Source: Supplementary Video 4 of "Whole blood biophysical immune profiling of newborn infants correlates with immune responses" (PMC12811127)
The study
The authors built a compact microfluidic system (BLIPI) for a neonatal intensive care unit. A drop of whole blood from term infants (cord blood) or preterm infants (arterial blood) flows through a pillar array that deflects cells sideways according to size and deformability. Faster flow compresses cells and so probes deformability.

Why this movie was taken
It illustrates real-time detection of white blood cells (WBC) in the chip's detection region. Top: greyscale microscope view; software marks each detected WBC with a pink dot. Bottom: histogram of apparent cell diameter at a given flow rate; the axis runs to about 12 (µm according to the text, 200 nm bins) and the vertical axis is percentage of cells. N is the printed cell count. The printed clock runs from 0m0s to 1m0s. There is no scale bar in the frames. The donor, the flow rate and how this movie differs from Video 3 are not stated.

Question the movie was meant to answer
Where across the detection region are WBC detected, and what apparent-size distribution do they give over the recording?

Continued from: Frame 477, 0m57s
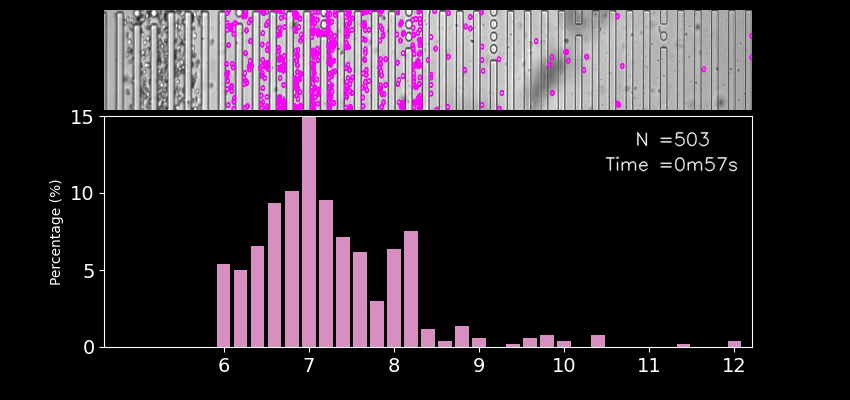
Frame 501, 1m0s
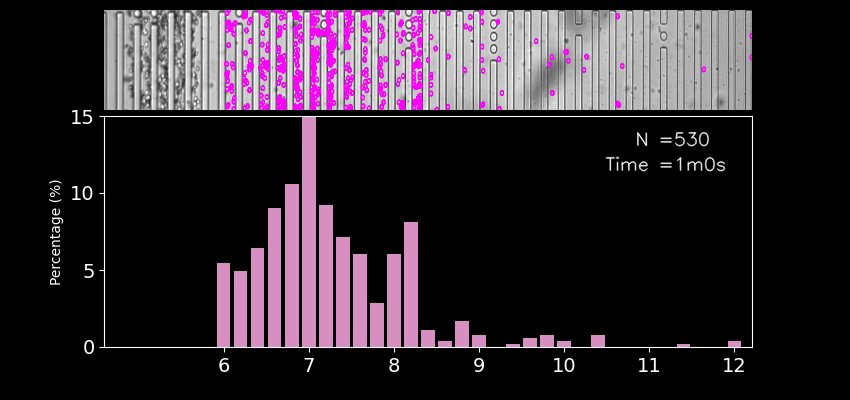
Leukocytes finish the minute sorted as they have been for most of it, so the blood sample behaves as a stable mixture whose cells show no lasting shift in size or deformability. Of 27 new detections, six join 7–7.2, which ends at 26% of 530 cells, while 6.8 and 8.2 gain five each.

The 8.2 cells arrive one or two at a time, lifting that bin back to 8%, whereas 8.0 gains none; together these bins still hold 14%, and the valley at 7.8 gains nothing. A subset of larger or less compliant leukocytes is plausible, but one flow rate cannot separate true size from squeezing, and lane geometry may still sharpen the peak.

About 93% of cells exit between 6.0 and 8.2. Beyond that, two appear at 8.8 in one step at opposite ends of one lane, probably one cell recounted, and one at 9.0. Detections again come in an early burst before slowing, consistent with patchy delivery.

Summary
The pillar array lets small or compliant blood cells follow the flow and pushes larger or stiffer ones sideways, so a leukocyte's exit lane reports an apparent diameter that combines size with squeezing. Throughout the minute, densely packed small cells, probably red cells, stayed below about 6, and sparse leukocytes were called beyond them. The three calls at 0 s are probably fixed features, since a companion recording opens with marks at or close to the same places. By 1 s, 27 cells already centred on 7–7.2. By 9 s (N=97), a main group was clear. By 12–18 s, a lesser group at 8.0–8.2 had become firmer. From 26 s to 60 s (N=245 to 530), the core held about 26–27% and the lesser group mostly 14–17%. The histogram is cumulative, but the new cells of successive intervals also show no significant shift, so a mixed population without lasting stiffening or softening explains this best. Uneven arrivals and repeat calls probably caused the shorter swings. Repeats are common: calls sharing a step and a size bin are about three times as frequent as chance, and their marks are typically about 70% of the visible lane length apart, as expected if one passing cell is counted twice.

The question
Leukocytes are called from 6 to about 11.4, beyond which only the doubtful fixed pair at 12 is marked; about 93% lie between 6.0 and 8.2. The final distribution (1m0s, N=530) has its main peak at 7.0 (17%), a valley at 7.8 (about 3%), a lesser peak at 8.2 (about 8%) and a sparse upper tail. The 34 s frame already shows this shape, whereas the 0–1 s frames hold too few cells. Removing repeat calls after the opening seconds lowers the count by about a sixth at most but keeps both peaks. The movie answers clearly where calls fall and how they are distributed. It answers only partly for true leukocytes: identity is unverified, and one unstated flow rate cannot separate size from deformability.

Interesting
1. In a companion recording of what appears to be the same chip (Supplementary Video 3), leukocytes instead peak near 9.6 and are counted about four times more slowly (about 2 against 9 per second). Faster flow here, compressing the cells, would explain both; in other pillar arrays leukocyte displacement falls as shear rises (PMC4213443). I am moderately confident, because the donor and flow rates are not stated. The same blood run at several flow rates, with size-matched beads, would test it.

2. The lesser 8.0–8.2 group persists across the 7.8 valley, but it lies mainly in one physical lane that the bin edge splits in two. The companion run shows no peak there, so that lane does not always collect cells. The two groups could be different cell types: labelled T cells and neutrophils do exit such arrays in overlapping but distinct bands (PMC4213443). Neutrophils are usually the most numerous leukocyte in term cord blood (PMC6868547), so the main core could be compressed neutrophils rather than lymphocytes. I am fairly confident of the peak but not of its cause. Lineage antibodies would test this.

3. Calls stop abruptly below 6.0, beside the packed cells, in both recordings. Small lymphocytes may go uncounted there, while nucleated red cells may be miscalled as WBC. I am fairly confident that this is a detection limit. CD45, CD235a and nuclear labels could distinguish these cells.

4. About 7% of calls lie beyond 8.2. They could be large or stiff leukocytes, or leukocyte–platelet aggregates. My confidence is low: several are same-step repeats in one lane, some lie near the shadow, and the pair at 12 never grew. Single-cell tracking with CD45 and CD41 labels would help.

